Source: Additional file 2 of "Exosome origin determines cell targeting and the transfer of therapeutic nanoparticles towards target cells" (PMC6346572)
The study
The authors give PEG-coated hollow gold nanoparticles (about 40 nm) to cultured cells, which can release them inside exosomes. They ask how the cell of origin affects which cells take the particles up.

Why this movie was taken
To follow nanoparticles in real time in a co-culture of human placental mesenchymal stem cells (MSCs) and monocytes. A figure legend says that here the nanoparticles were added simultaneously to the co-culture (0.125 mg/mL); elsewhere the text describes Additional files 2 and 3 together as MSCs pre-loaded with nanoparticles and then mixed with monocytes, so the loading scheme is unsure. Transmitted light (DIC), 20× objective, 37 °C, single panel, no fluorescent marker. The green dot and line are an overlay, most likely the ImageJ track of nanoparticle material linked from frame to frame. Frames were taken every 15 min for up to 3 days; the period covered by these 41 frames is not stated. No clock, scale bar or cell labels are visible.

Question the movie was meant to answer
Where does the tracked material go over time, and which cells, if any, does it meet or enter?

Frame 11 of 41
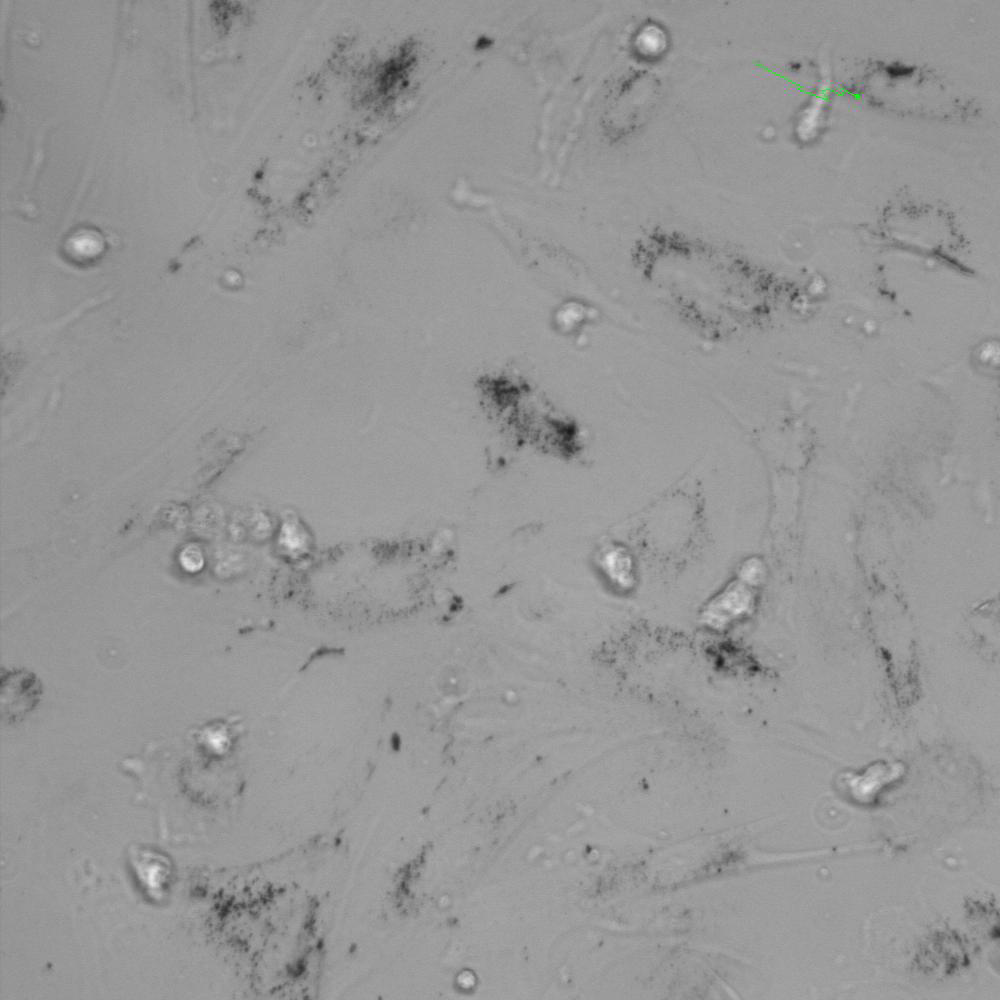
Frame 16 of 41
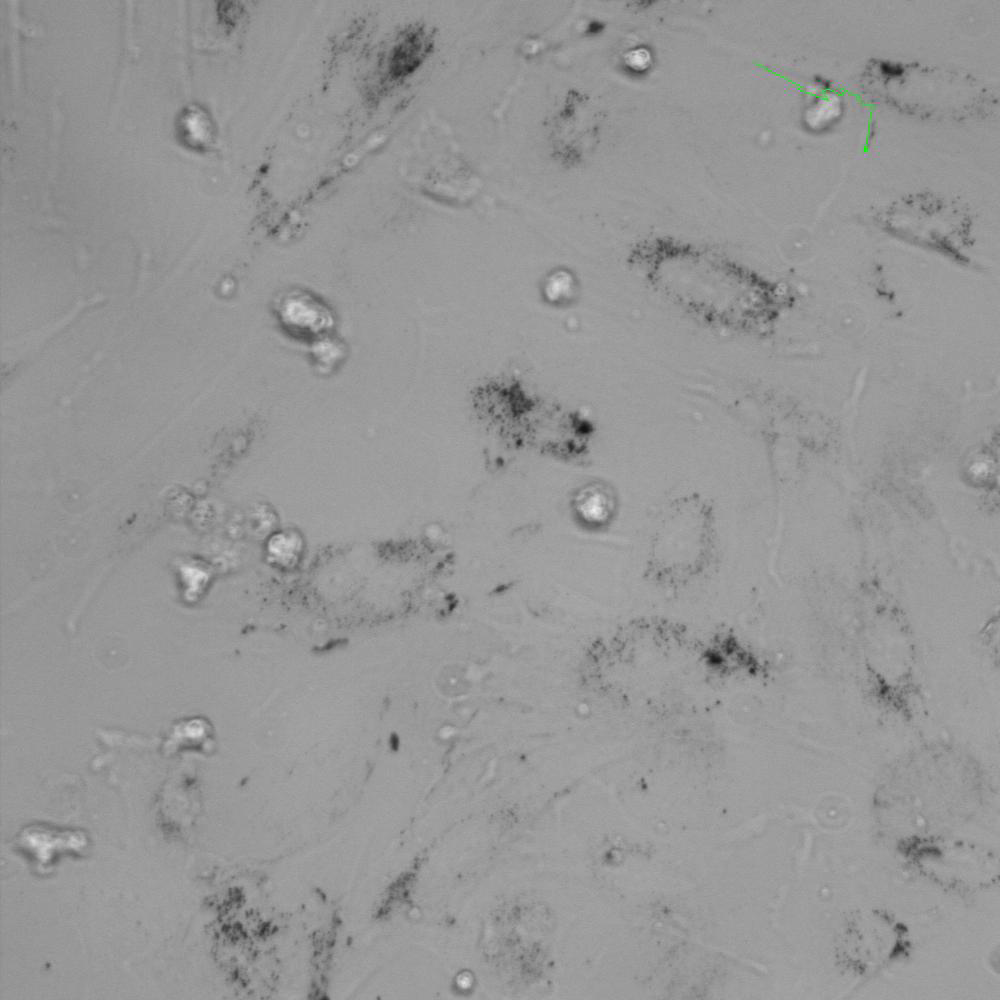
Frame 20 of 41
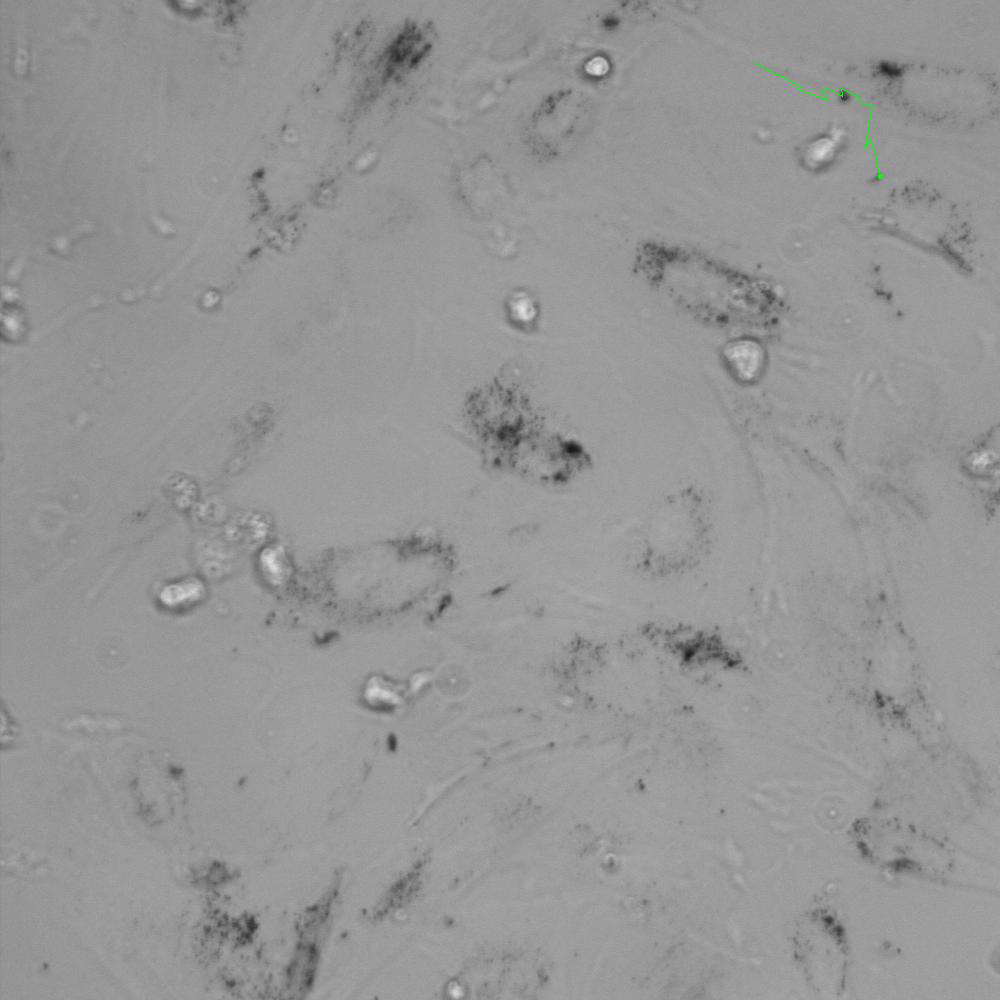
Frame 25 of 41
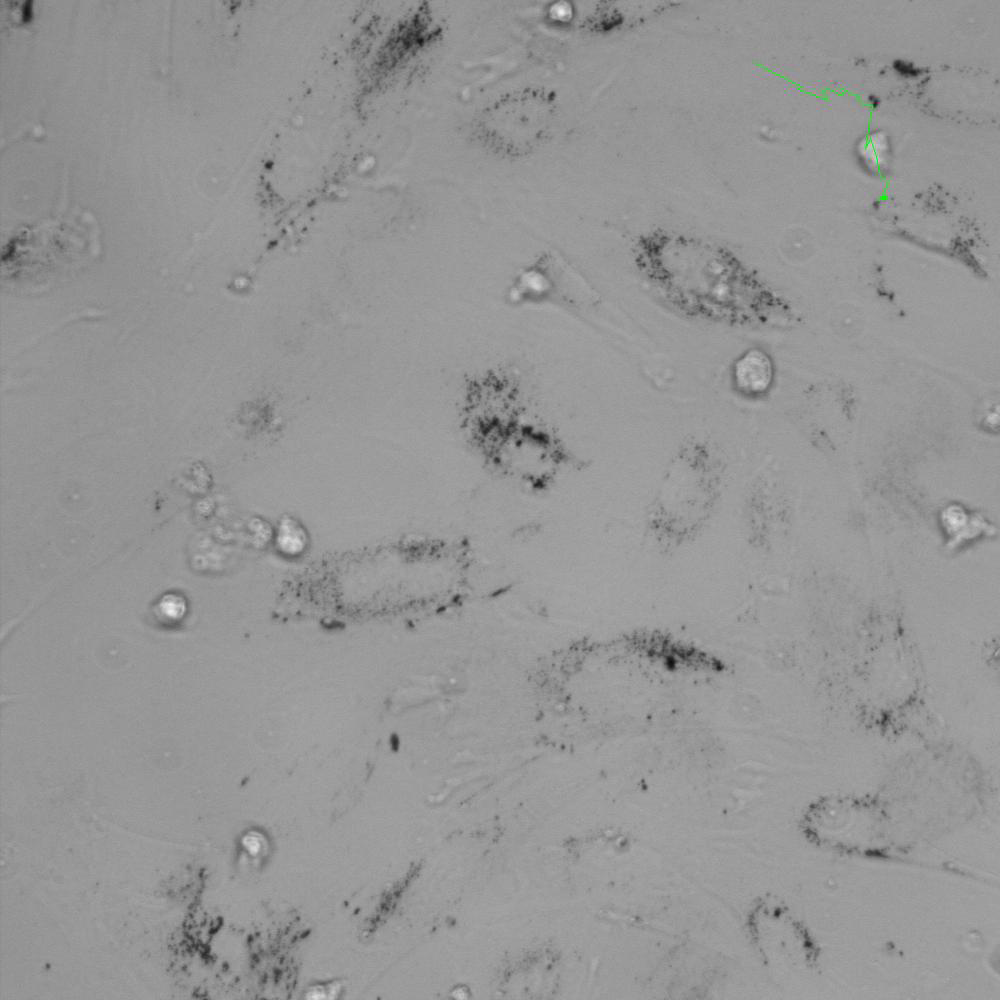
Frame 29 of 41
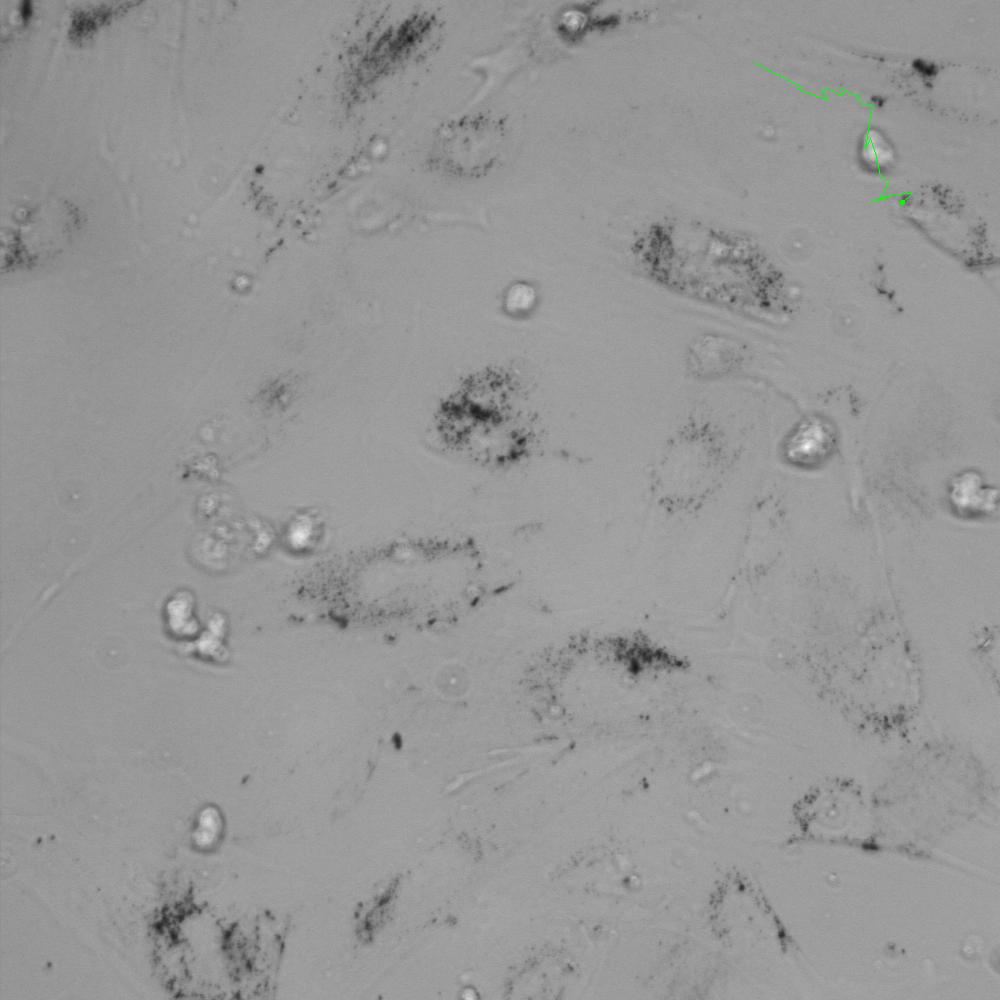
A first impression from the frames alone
Small refractile spheres at an MSC's tip appear to end up beside its nucleus. Seen: a small cluster of bright spheres sits at this MSC's far tip from frame 1 to about frame 16. From about frames 17-20 similar spheres lie inside the granule outline, and by frames 26-28 they are over the clear perinuclear area, where bright bodies persist late. The cell's far end stays roughly in place, so the spheres seem to move inward relative to the cell. Inference: the MSC may be engulfing apoptotic bodies or large vesicles, so cargo would be moving into an MSC rather than out of it. Identity is not certain across frames 15-20. New vacuoles forming in the cell, or spheres carried rearward on its upper surface, could look the same.

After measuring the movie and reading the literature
Debris spheres end up beside a cell's nucleus
In one stem cell, two small bright spheres that start off its end appear to be drawn inward and finish beside the nucleus, but this flat movie cannot tell whether the cell swallowed them or carried them on its surface.

What cannot be settled comes first: this is a flat transmitted-light movie, so whether the spheres went into the cell or over it is untested. What is seen is one event in one mesenchymal stem cell.

Two debris-like spheres, roughly 6 um each, begin off the cell's tip with a gap between them and the gold granules. The cell meets them near frame 5 and they are embedded in its tip by frame 12. Between frames 15 and 24 bright ringed bodies run inward; the trailing one goes from 0.96 to 0.68 of the cell's long axis and reaches the middle by frame 27. From frame 28 a smooth and a speckled body sit beside the nuclear clear zone and travel with the cell to the end. Fixed debris stays put, so this is not drift.

Identity was the first reader's worry. Correlation tracking could not help, because random patches match equally well. A better marker is a dark speck attached to the pair from frame 1: it can be followed to frame 26 and stays about 20 px from the trailing body across frames 14-20. The link is weaker at 21-25, and the leading body is unsure at 15-16.

The speck also argues against a simple engulfment story. It moves inward along the cell margin, as cargo on the surface would. On a neighbouring cell, a similar body moves from tip to nuclear flank and later back to the tip. A clump of debris next to that cell is not taken in, and in the other movie debris sits at cell edges without clear entry. For engulfment stand the fading of the trailing body during passage and the lasting position by the nucleus; the leading body does not fade. Counting gold granules under the bodies gave no verdict, because the smooth body looked equally granule-free while still outside. I put engulfment at 45% and surface carriage at 38%.

The source paper follows gold from stem cell to stem cell and does not mention this; Fig. 4c contains the starting tip unlabelled. Figure 3 shows only gold and exosome markers in stem cells, and the supplement's images could not be opened. Engulfment of dying cells by MSCs is already established with labelled targets and z-stacks (PMC10349065). If real, this adds one unproven instance in a new setting. Monocyte origin, and any gold carried in, are guesses.

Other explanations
1. Carried rearward on the cell's upper surface, about 38%. For: the attached speck travels about 108 px in x with the pair along the cell margin, apparently outside the main granule band; on a second MSC a body moves from the tip (about 460,540) to the nuclear flank (about 405-415,545) by frames 22-32 and back to about (465,535) by frame 41, and it too is not granule-poor (8 of 17 frames). Against: in our cell the pair stays by the nucleus to the end, inside the granule outline. The speck could itself lie inside thin cytoplasm.
2. New vacuoles at the centre while the edge spheres fade or leave, about 12%. For: other bright vesicles are inside by frame 15, and links fail at 15-16 and 21-22. Against: the pair is not seen leaving; the speck co-moves with the trailing body; late pair matches in size, spacing and texture.
3. The cell slides over fixed bodies, under 5%. Against: the bodies move about 60-70 px left over frames 15-24 in the fixed frame while debris is still.
4. Drift or focus artefact, under 2%.

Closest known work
PMC10349065 (opened, passages) is the nearest: mouse ST2 and mouse and human bone-marrow MSCs engulf end-stage neutrophils and other apoptotic targets, with confocal video, z-stacks and a void in the cytoplasm; it cites earlier MSC phagocytosis papers. Same: MSC as non-professional phagocyte. Differs: labelled targets and proof of entry. Left as new here: only the setting (one placental, gold-loaded MSC beside THP1 monocytes), unproven.
PMC3485219 (opened, passages): maturation of phagosomes with apoptotic-like red cells in smooth muscle cells; same class of behaviour, different cell and markers.
PMC8742185 (not opened): human adipose MSCs take up beads and microbes. PMC5712531 (not opened): fibroblasts, endothelium and epithelium long known to engulf apoptotic cells. PMC3312890 (not opened): astrocytes engulf dead cells in time-lapse.

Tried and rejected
Patch correlation as an identity test: random patches score as high. Convex hull of gold as inside/outside test: calls the bodies inside from frame 3, while visibly outside. Granule exclusion under the bodies: fails its own control, since the smooth body scores the same when outside. Brightness against focus as a height test: not decisive. Second MSC as a repeat: the body returns outward, so it counts for surface carriage. First debris track used a wrong seed, redone in a check. First plotting call failed; the supplement's images would not open.

